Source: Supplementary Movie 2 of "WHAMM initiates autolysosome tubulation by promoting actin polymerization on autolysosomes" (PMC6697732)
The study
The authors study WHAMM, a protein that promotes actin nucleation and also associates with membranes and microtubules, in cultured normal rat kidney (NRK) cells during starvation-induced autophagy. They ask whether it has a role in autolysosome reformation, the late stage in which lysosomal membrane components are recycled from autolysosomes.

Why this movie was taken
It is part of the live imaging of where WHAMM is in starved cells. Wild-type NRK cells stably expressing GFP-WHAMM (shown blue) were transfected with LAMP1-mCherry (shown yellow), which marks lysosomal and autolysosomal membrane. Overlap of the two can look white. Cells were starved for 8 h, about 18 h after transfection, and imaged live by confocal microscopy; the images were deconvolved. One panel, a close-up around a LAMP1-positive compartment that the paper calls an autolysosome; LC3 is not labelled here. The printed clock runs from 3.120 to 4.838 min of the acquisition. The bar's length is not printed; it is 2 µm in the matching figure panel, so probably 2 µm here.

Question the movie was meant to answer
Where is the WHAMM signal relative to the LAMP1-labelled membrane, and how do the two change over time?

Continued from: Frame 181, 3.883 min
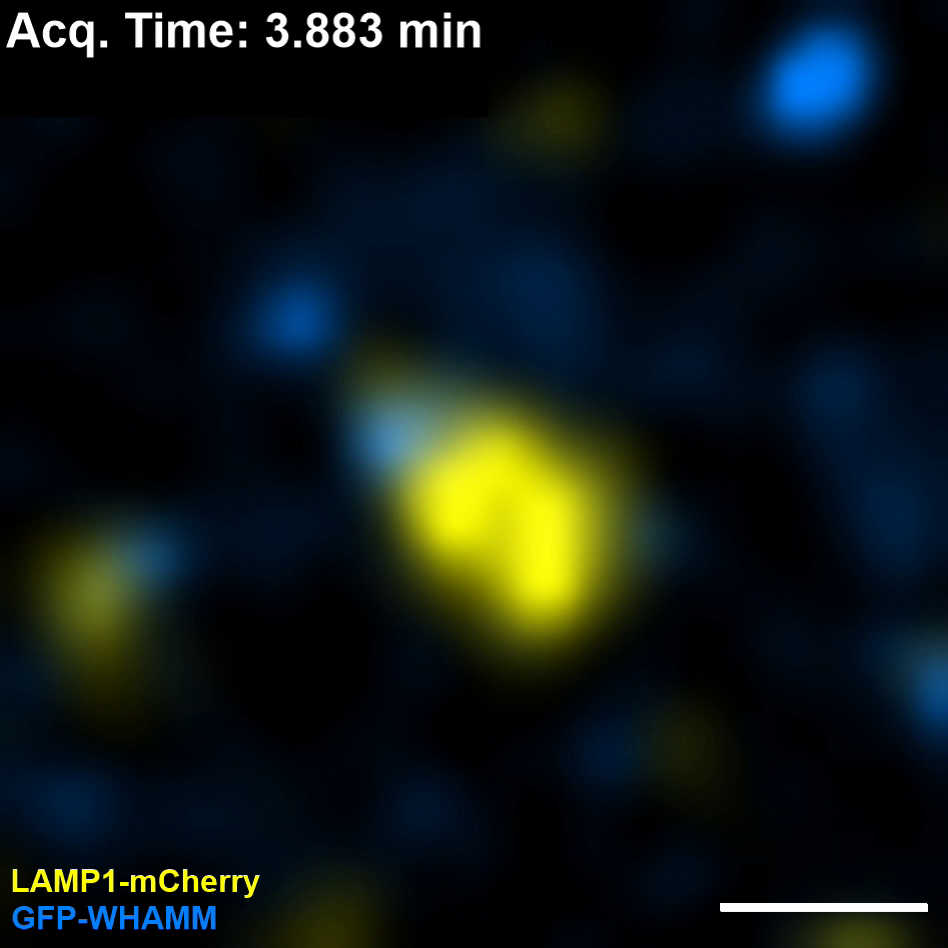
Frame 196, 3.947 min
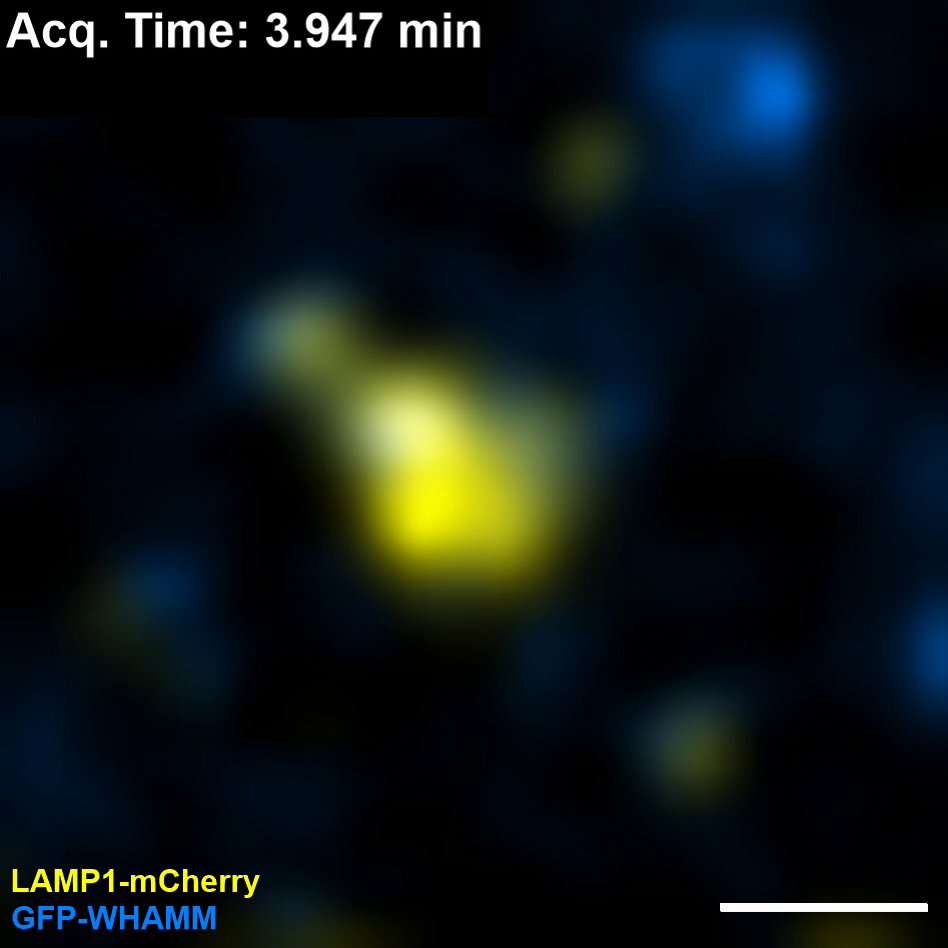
The autolysosome now carries a LAMP1-positive knob close against the body with only a shallow dip between them, so the dim tip of my last note was most likely still attached. In about 4 s the tip brightened and its leading edge moved roughly 1 µm (if the bar is 2 µm). The main body moved about 0.7 µm the same way, so the extension itself gained only about 0.3 µm. Blur could hide a small gap, so attachment is likely rather than shown.

WHAMM now marks both ends of this extension. The persistent patch, held at this pole for about 42 s, barely moved while bright LAMP1 spread into it, giving strong overlap at the base. A second patch touches the knob's outer side, where a separate WHAMM punctum sat just beyond the tip. The tip may have met and captured it. Arp2/3-driven actin could brace the base while actin or a motor pulls the knob, which would suit an early reformation tubule. A small WHAMM-bearing lysosome docking there remains possible.

Weak WHAMM also overlaps a dim LAMP1 shoulder, so association is no longer confined to one pole.

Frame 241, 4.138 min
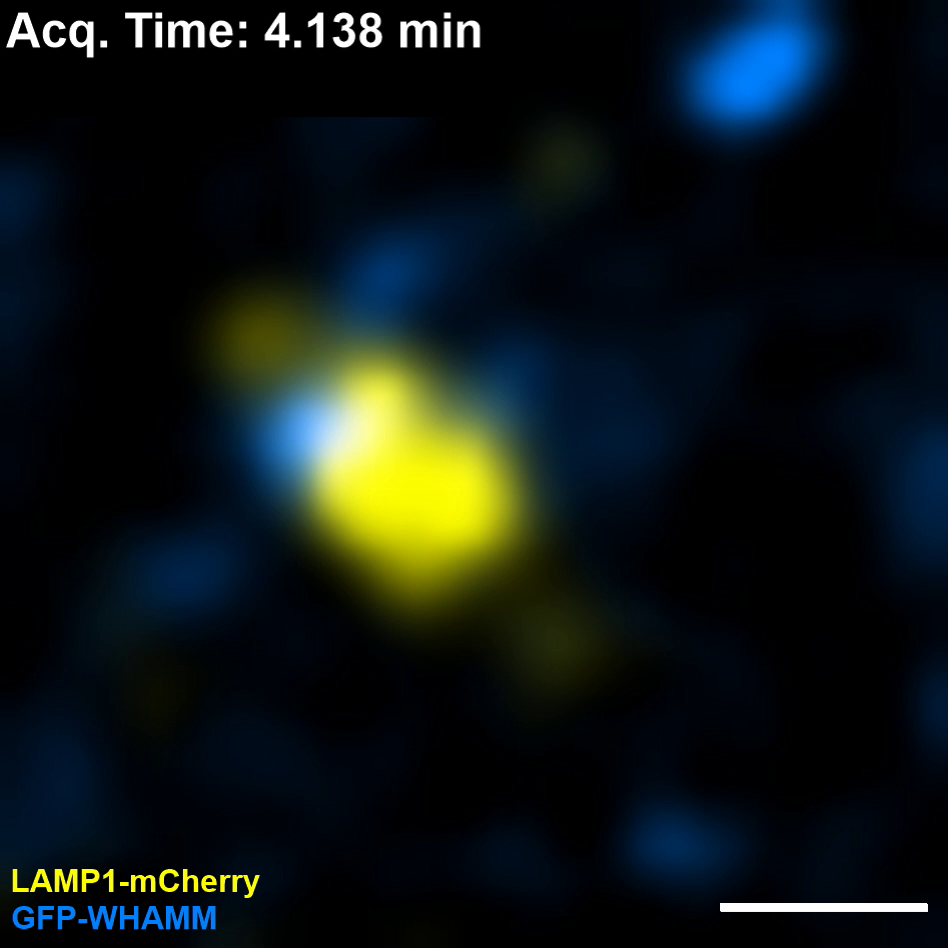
The autolysosome keeps a LAMP1 extension at its WHAMM-bearing pole throughout these 11 s. Its outer part stays roughly 1.8–1.9 µm from the body's centre (if the bar is 2 µm), where LAMP1 on other sides is weak or absent. It looked like a dim knob as a lumen reopened in the body, then at 4.074 min like a continuous short finger, and now like a knob again. Mainly the amount of LAMP1 along it changed, through membrane flow or tilt, rather than its reach. This is the best evidence yet for an early reformation tubule, although a small lysosome held at a fixed distance could look alike, and blur hides whether the neck is intact.

WHAMM changed more. The base patch dimmed by about a quarter at 4.011 min, while a weak punctum sat beside the knob; by 4.074 min both were brighter. Now the knob carries almost no WHAMM, and one patch, brighter than any before, lies at the body's edge between their former positions. The two may have merged, the tip patch may have slid inward, or more WHAMM was recruited. WHAMM has marked this pole for about 53 s, but not necessarily as one unchanged patch. Arp2/3-driven actin there could brace or squeeze the neck.

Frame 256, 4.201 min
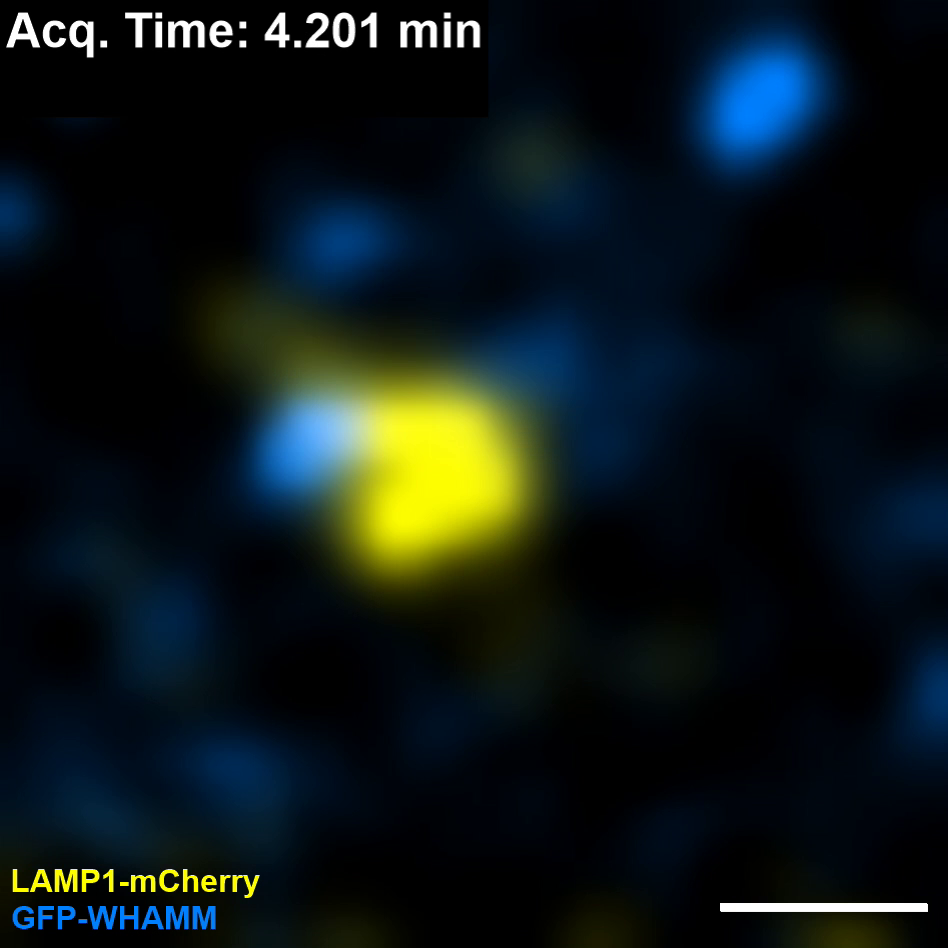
The autolysosome still carries its LAMP1 extension, now for about 15 s, but the round knob has dimmed and spread into a faint, continuous strand. The strand runs roughly 1.5 µm (if the bar is 2 µm), reaching about as far as the knob did. Membrane from the knob may have spread along a narrow tubule, which would look dim because it holds little LAMP1 per unit length. This fits an early reformation tubule and argues against scission about 4 s ago, though a separate dim lysosome drifting against the body, or a tilt into focus, could look alike.

WHAMM stays beside the strand's base, now for about 57 s, while very little lies along the strand. The bright LAMP1 has pulled back from this patch into a compact body with a notch facing it, reducing their overlap. Arp2/3-driven actin could be bracing or indenting the membrane here, but the notch may equally be the lumen seen at a new angle.

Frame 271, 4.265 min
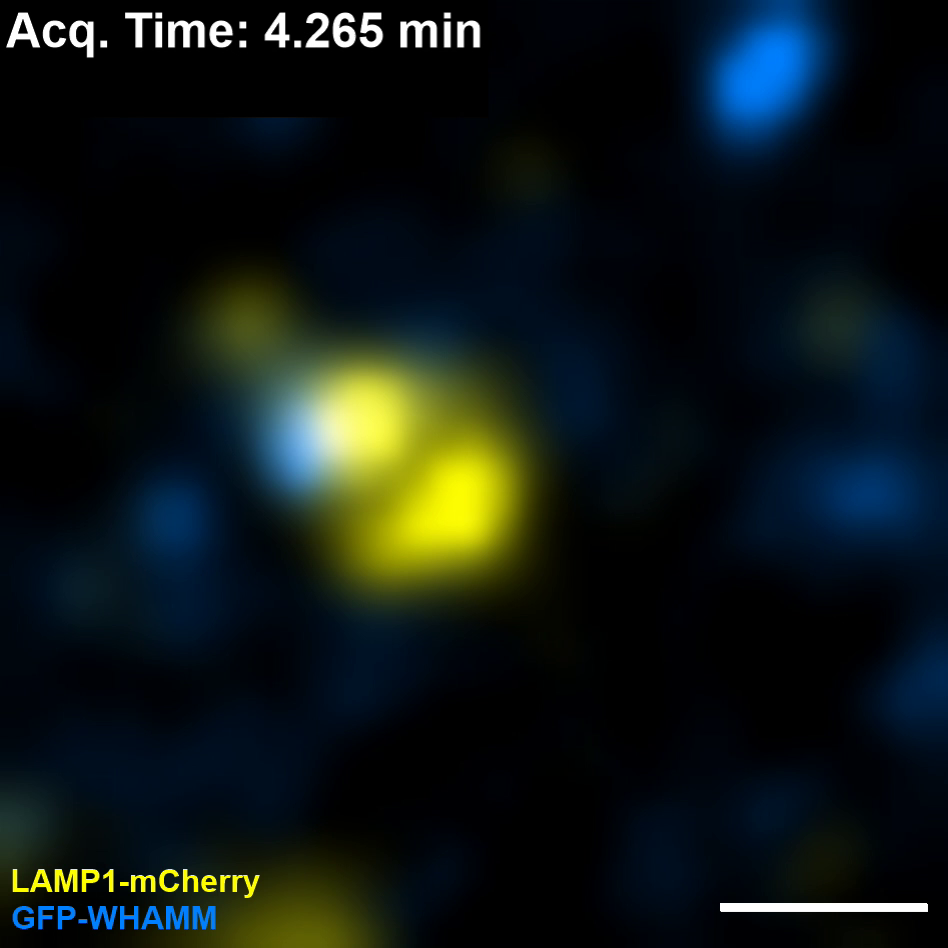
The autolysosome has reorganised at its WHAMM-bearing pole: within about 4 s the compact body became a rounded lobe, about 1 µm across (if the bar is 2 µm), and a larger domain behind it, separated by a dimmer band. LAMP1 persists in the band, so the two probably remain joined. WHAMM barely moved, but its overlap has spread into the near lobe and leaves the far domain nearly free. After about 61 s, this again favours a localised membrane site, where Arp2/3-driven actin might help shape a bud. The band could equally be the lumen seen at a new angle.

The extension persists after about 19 s. Its outer end has brightened back into a round knob at nearly the same place, while LAMP1 in the gap has hardly changed, so the knob stands out because the tip gained signal, not because the strand visibly broke. Membrane may have moved toward the tip, or the tip may have turned into focus. Blur from two close objects could also fill the gap, so a separate small lysosome held nearby is not excluded, but nothing here indicates release.

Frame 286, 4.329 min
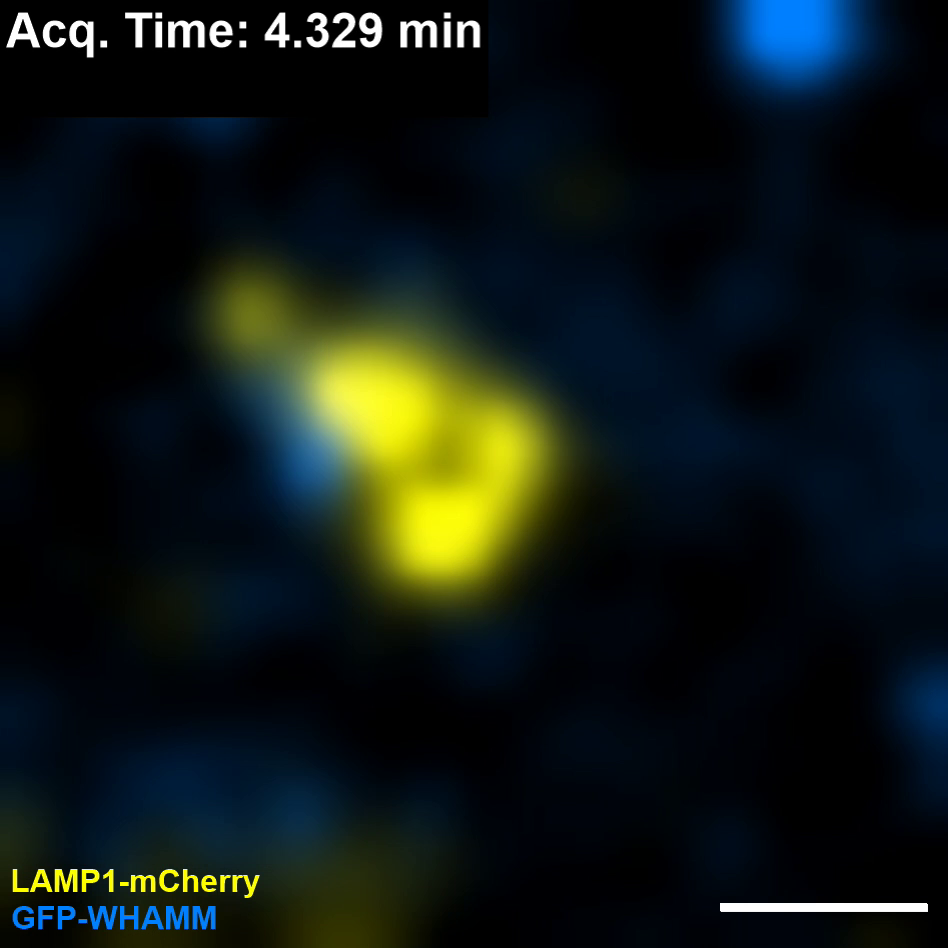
The autolysosome is reaching back toward its knob: within about 4 s the WHAMM-side lobe lengthened in that direction, and faint LAMP1 now spans the shortened gap. The knob brightened but hardly moved, as it has for about 11 s while the body kept changing shape. That favours a membrane tether over a released proto-lysosome, although a small lysosome docked or held on the same microtubule would also stay put.

The lobe now joins two other bright LAMP1 domains in a rim around a small, dim lumen, so the band in my last note was more likely this lumen than a constriction shaping a bud.

WHAMM has dimmed and spread into a streak along the lobe's outer flank, reaching toward the knob, with less overlap than before. Some may have dissociated or left focus. After about 65 s it still keeps to this pole, where Arp2/3-driven actin might brace the side of the extension rather than push its tip.

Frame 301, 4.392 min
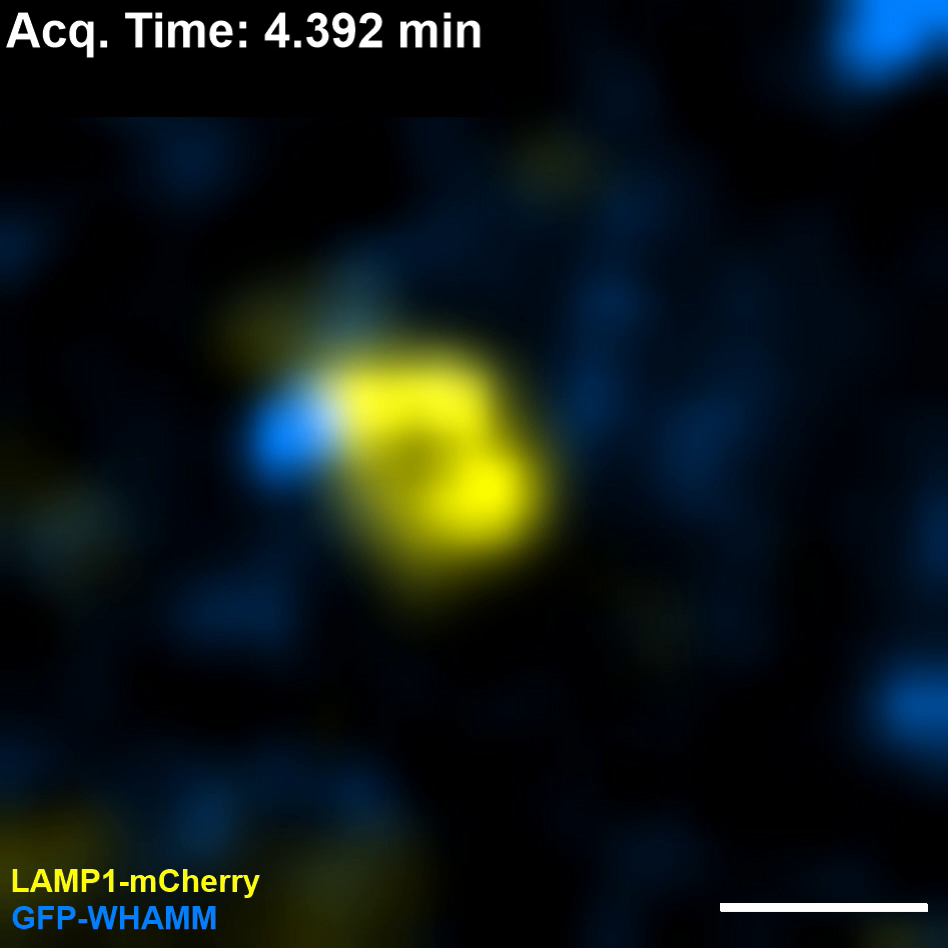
The autolysosome has drawn its extended lobe back into a compact, rounded body around a wider lumen, while WHAMM has condensed at the same pole. The dim streak of about 4 s ago is now a bright, compact patch, overlapping LAMP1 only at the corner of the rim. WHAMM may have clustered or been newly recruited, so the earlier dimming was probably not lasting dissociation. Because most of the patch lies outside the strong LAMP1 signal, it could also be on a docked vesicle or thin membrane carrying little LAMP1.

WHAMM has kept here for about 69 s, and moved little while the brightest LAMP1 domains shifted around the rim. It may be anchored partly to microtubules or actin, with the membrane turning against it, although tilt could also redistribute LAMP1.

The knob has faded almost in place to a faint haze. Its membrane may have drained back into the body, or it may have left focus; no departing vesicle shows scission. Weak WHAMM lies between this haze and the body, possibly on residual neck membrane.

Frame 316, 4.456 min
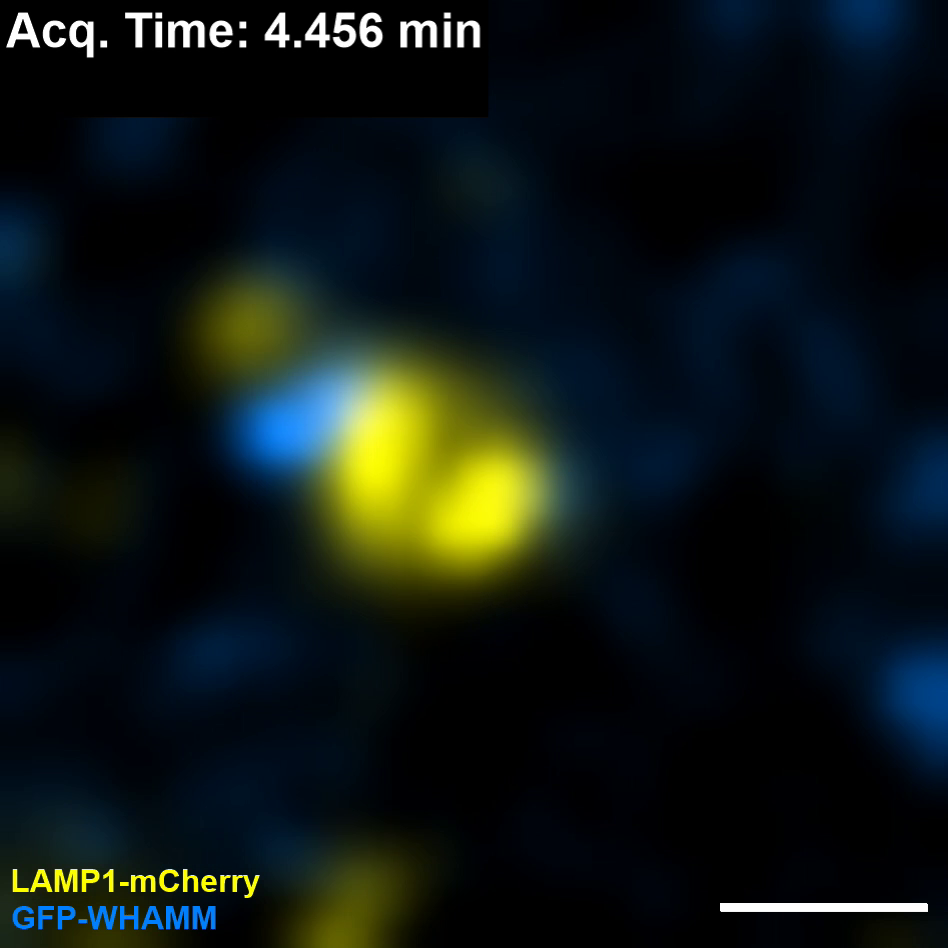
The autolysosome regains its LAMP1 knob, and WHAMM now occupies much of the gap between knob and body. The knob returned within about 4 s almost exactly where it had faded, so it probably left focus, and my suggestion that it drained into the body is less likely. It has held this position for about 19 s, which fits a tethered tip, or a separate lysosome anchored nearby.

WHAMM, at this pole for about 73 s, has stretched from a compact patch into an oblique band over 1 µm long (if the bar is 2 µm). It overlaps LAMP1 at the body's edge and comes close to the knob. It could coat a thin neck, where Arp2/3-driven actin might brace or squeeze the membrane, but LAMP1 in the gap is too faint to show a neck or exclude scission.

The body's LAMP1 now forms two bright domains flanking a dim band, probably the same lumen seen at another angle. A faint WHAMM haze touches the opposite side, possibly a passing punctum.

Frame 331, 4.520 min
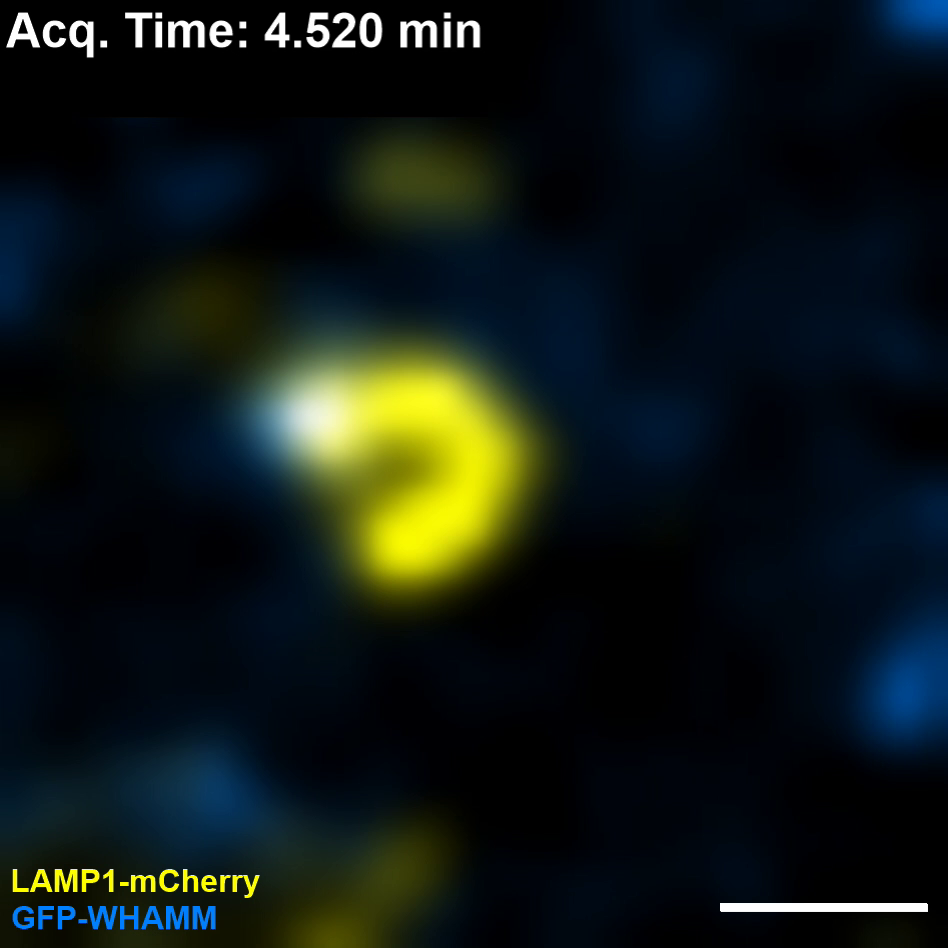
The autolysosome's membrane now coincides with WHAMM, giving some of the strongest overlap in the movie. Over about 4 s the oblique WHAMM band condensed into a compact spot with its centre almost unmoved, while strong LAMP1 reached outward by a few tenths of a micrometre (if the bar is 2 µm) to meet it. This resembles the event at 3.947 min and suggests that WHAMM, here for about 76 s, holds a site that the membrane repeatedly extends or turns into. Arp2/3-driven actin could brace a bud there, but there is no tubule.

The rest of the LAMP1 rim carries little WHAMM and curves around a dim lumen, much fainter on the side below the WHAMM spot. That is probably the same vesicle seen at a new angle rather than an opened membrane.

The knob has dimmed and lies slightly farther out, with no LAMP1 bridge clearly visible. My reading of the WHAMM band as a coat on a thin neck is therefore weaker; release, a separate lysosome or focus loss all remain possible. The weak WHAMM on the opposite side has gone, so it was probably passing.

